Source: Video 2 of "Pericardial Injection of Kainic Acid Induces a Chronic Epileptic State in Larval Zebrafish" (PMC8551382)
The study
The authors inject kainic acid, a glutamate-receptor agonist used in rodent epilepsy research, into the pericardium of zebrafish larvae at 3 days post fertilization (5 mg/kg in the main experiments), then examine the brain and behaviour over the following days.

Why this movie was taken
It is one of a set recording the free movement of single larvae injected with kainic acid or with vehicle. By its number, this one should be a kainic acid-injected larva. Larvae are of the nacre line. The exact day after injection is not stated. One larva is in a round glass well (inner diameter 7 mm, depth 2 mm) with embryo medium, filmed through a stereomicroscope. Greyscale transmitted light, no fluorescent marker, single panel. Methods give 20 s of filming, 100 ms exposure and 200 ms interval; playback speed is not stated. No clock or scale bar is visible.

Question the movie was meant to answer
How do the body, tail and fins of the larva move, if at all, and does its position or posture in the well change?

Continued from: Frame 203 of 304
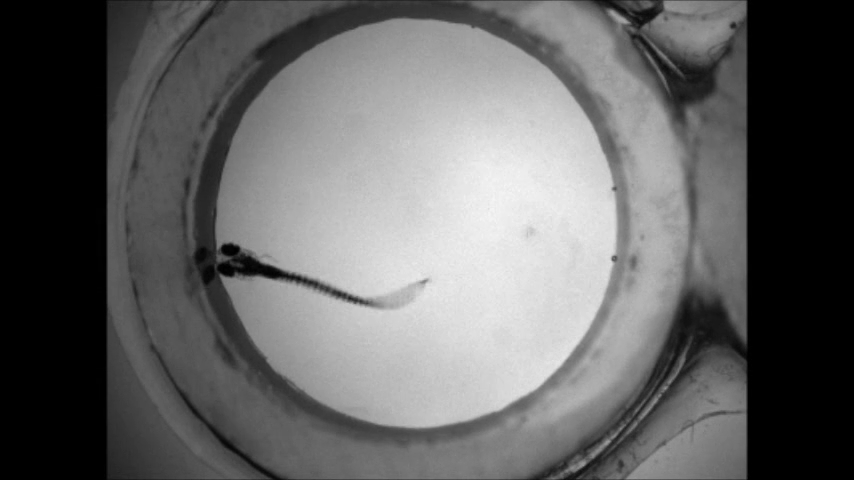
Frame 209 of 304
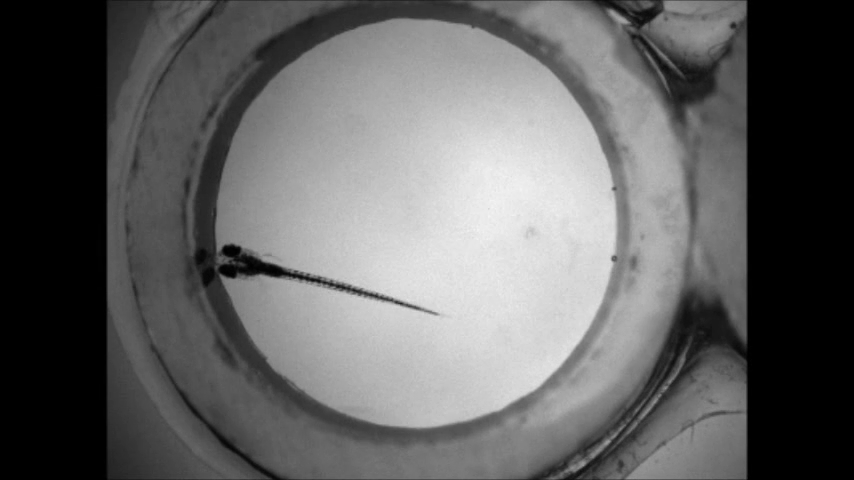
The larva's spinal circuits wind down even this powerful effort within a few tenths of a second. The deep bend gives way to a shallower bend toward the same flank, and then to a straight body that is sharp to the tail tip, about 0.4 s in all if 304 frames span 20 s. Unlike the earlier effort that was straight by the next sampled posture, this one shows an intermediate step. In other larvae, tail-beat amplitude falls toward the end of a bout [PMC3281131], so the smaller bend, smeared only narrowly near the tail fin, is probably a weaker late stroke. It could also be the tail recoiling elastically as the myotomes relax, with unseen beats between.

The visible pectoral fin trails during the deep bend, swings forward during the weaker one, and trails again at rest. In other larvae the fins join in as a fast swim slows and its tail beats become shallower [PMC3281131], so this order fits a bout passing from strong to slow swimming before it stops. Strong recruitment on both flanks has thus again ended in rest rather than continuous convulsion, with the upright head still against the wall. The body keeps about 10 degrees of its turn.

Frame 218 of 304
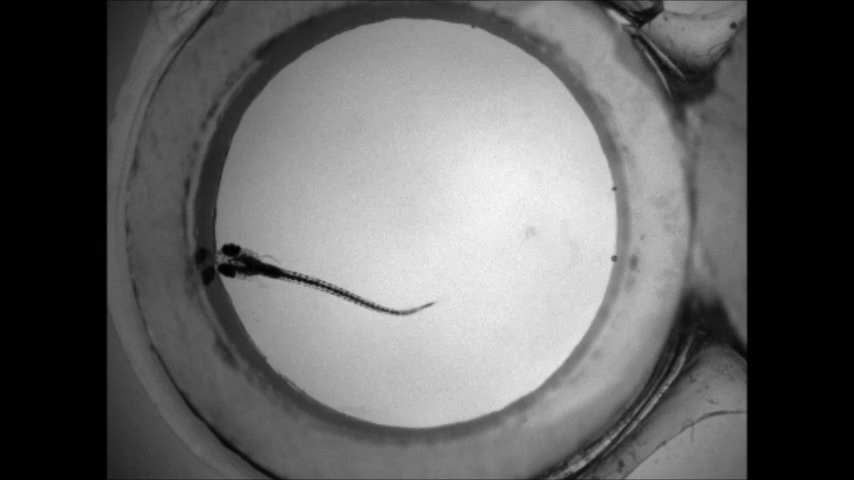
The larva's spinal circuits rest for about half a second after the powerful left-right effort, if 304 frames span 20 s, and then start another effort abruptly. Through the rest the body is straight and sharp to the tail tip, so the myotomes on both flanks have probably relaxed. This pause is about as long as an earlier one that followed a weaker effort, so the strong drive leaves no prolonged silence of the kind that can follow a seizure.

By the next sampled posture the body forms an S, with the trunk curving gently one way and the tail more sharply the other. Most of the body is sharp and only a short stretch before the tip smears, so the tail is probably near a turning point, though unseen beats may have come first. The visible pectoral fin stays trailing beside the trunk, again showing that the fin-tail link is loose. The upright head hardly moves at the wall.

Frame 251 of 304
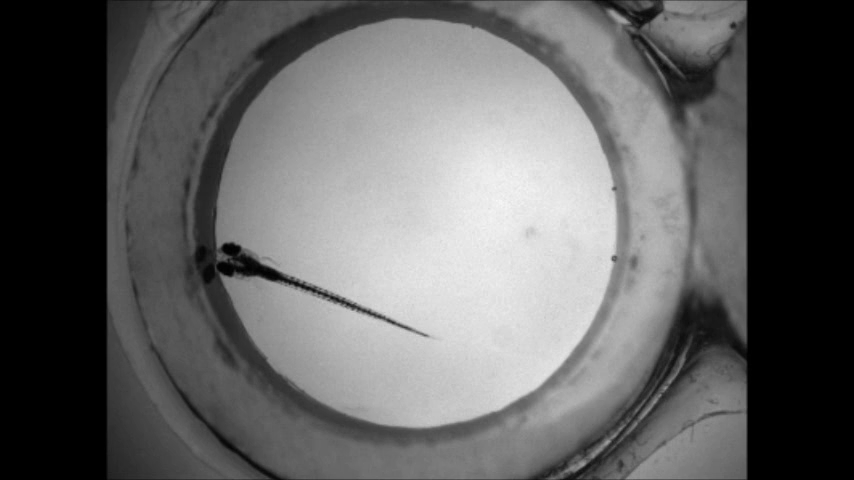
The larva's spinal circuits run through the longest stretch of activity so far before stopping. The S-shaped bend almost straightens, then the trunk curves more deeply with the tail hooked to the same flank; the hook eases, the tail hooks sharply to the opposite flank in one sampled posture and back again in the next, and a broad smear is followed by a smaller bend toward the opposite flank before the body lies straight and sharp. If 304 frames span 20 s, this takes about 2.2 s, with a bend in eight successive sampled postures, or about 1.5 s. The activity may therefore be one longer bout or several efforts with short rests unseen, so rest after each effort is less certain than I implied.

The quick double reversal shows both flanks being recruited in turn within the run, with left-right switching intact, so this is better read as prolonged swimming than as a held or one-sided contraction. Sharp and smeared bends alternate, so motor drive or stroke phase keeps changing. The visible pectoral fin swings forward with the first two deep S bends and then trails while the tail is still bending. The upright body ends pivoted by roughly another 7 degrees about the head, still at the wall.

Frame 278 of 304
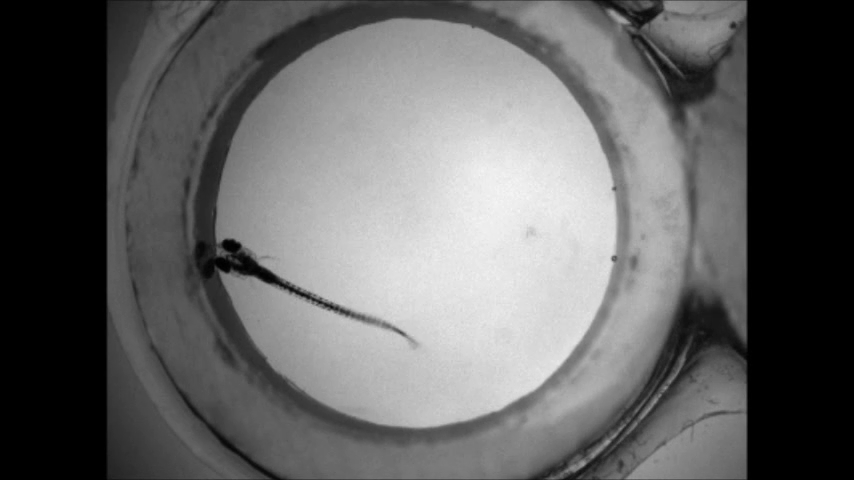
The larva's spinal circuits return to separate efforts with rests between them: an S-shaped bend, a straight body, a second S that deepens toward the same flank, another straight body, then a bend to the opposite flank. If 304 frames span 20 s, this takes about 1.8 s. The straight postures are sharp to the tail tip, so the myotomes probably relax again and the longer activity in the last note did not escalate.

The visible pectoral fin swings forward in all three sampled S bends but trails at both rests and in the opposite bend. In other larvae, the two fins alternate in step with trunk bending during slow swimming. This fin may therefore follow the phase of the stroke, which would explain part of the looseness I described earlier.

The last bend smears in the rear third and at the fin, with a sharper stretch between, again fitting a travelling wave. The upright body pivots slightly, but the head stays at the wall.

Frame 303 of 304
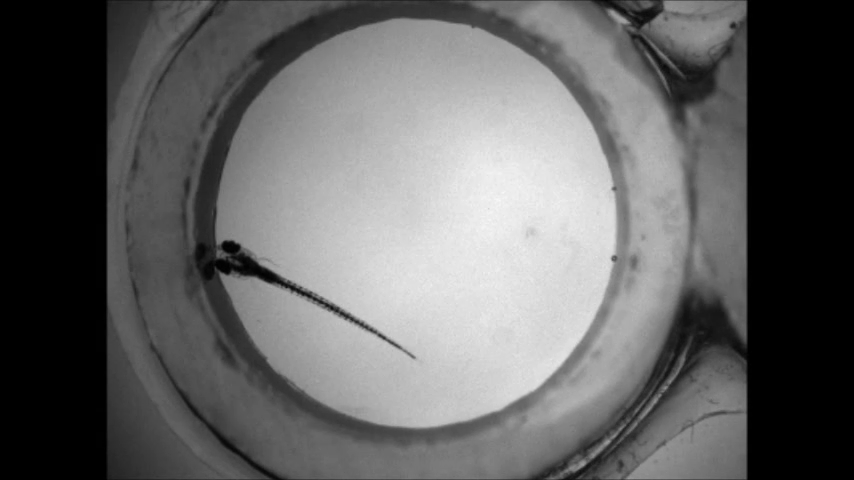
The larva's spinal circuits complete two tail efforts, separated by a brief near-rest, and finish quiet. The bend first deepens, then the body is almost straight and sharp. The tail next curves weakly to the other flank, hooks hard back to the first, stays there in a shallower bend, flicks slightly to the other side and slightly back, and straightens in the last sampled posture. If 304 frames span 20 s, this takes about 1.6 s. The second effort thus fades by shrinking bends that change side, which fits weakening but still alternating motor drive better than simple elastic recoil, though unseen beats remain possible. In the hard hook the rear trunk smears while the tip stays sharper, fitting a tailward wave.

The visible pectoral fin swings forward in the deepening first bend but trails in the later bends to that flank, so bend side alone does not set its position, weakening my phase explanation.

Across the movie, the larva keeps its upright posture and working muscles on both flanks, yet only slips about 1.1 mm along the wall and pivots there. Whether kainic acid causes this poor travel cannot be judged without vehicle-injected larvae and open water ahead.

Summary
Descending brain commands drive the spinal pattern generators, whose motor neurons contract the left and right trunk myotomes in turn. This larva used that system in repeated short efforts separated by brief rests, pressed head-first against the well wall. Times assume that 304 frames span 20 s, which fits 101 distinct exposures 0.2 s apart. Most early bends were weak and lay in the rear third, but an S at 1.3 s (frame 20) and a wide sweep at 1.9 s (frame 29) already recruited more of the body. Stronger efforts followed at 7.4 s (frame 113), which stopped within 0.4 s, and with a mirror-image S reversal by 8.6 s. The strongest left-right swing ran from 13.0 to 13.4 s (frames 197 to 203) and faded within about 0.4 s. The longest run, with bends to both flanks, lasted from about 14.7 to 16.2 s (frames 224 to 247); separate efforts then resumed until the fish lay straight at 20 s. S shapes and uneven tail blur suggest a tailward wave. The circuits that start, alternate and end efforts therefore probably still work, with no sustained convulsion seen.

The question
The movie answers this partly. Body and tail move repeatedly to both flanks (frames 92, 131, 197 and 203), with straight rests between (frames 71 and 303), and the visible pectoral fin swings out and back. The larva stays upright and never leaves the wall. Its net change has two parts. By 9.4 s (frame 143) the head has slipped about 0.9 of its total 1.1 mm along the wall while the body axis turns about 20 degrees. After that the head is nearly pinned and the body pivots about 26 degrees more, ending much more oblique to the wall. Beat frequency cannot be resolved, the day after injection is unknown, and the wall blocks thrust, so this movie alone cannot show whether kainic acid impairs swimming.

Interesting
First, the body always turns the same way, yet the sampled bends are balanced: 26 to one flank and 25 to the other. One flank predominates before 9.4 s (14 against 7) and the opposite one afterwards (19 against 11), so a single fixed left-right imbalance is unlikely; the wall's curve may steer the turn. I am confident of the turn, less of the balance because sampling is coarse, and unsure of the cause. Tracking the same fish in open water and at both wall orientations would test it.

Second, the larva is restless yet goes almost nowhere: about 58 of 101 sampled postures are bent, and no straight rest exceeds about 0.8 s. In companion movies, whose treatment is not labelled, two larvae near a wall lie still for seconds at a time, and a third circles the well at up to about 15 mm/s. Overexcited motor circuits, weak thrust or failure to turn from the wall could each explain this. In other larvae bathed in kainic acid, lateral-line hair cells are lost within hours [PMC5255535], so poorer flow sensing is also possible. I am confident of the activity, not the cause. Bout counts, touch tests and hair-cell staining in both groups would help.

Third, in normal slow swimming a pectoral fin swings out when the tail bends to the opposite flank [PMC3281131]. The visible fin does this around frame 56, but around frames 224 and 257 it swings forward while the tail hooks to its own flank, and in some strong bends it only trails. Fin-trunk coordination may be altered, or the opposite curve of the trunk in those S bends may set the fin's phase. I am moderately sure of the variability only. Filming at several hundred frames per second, with fin and trunk nerve recordings, would distinguish these.

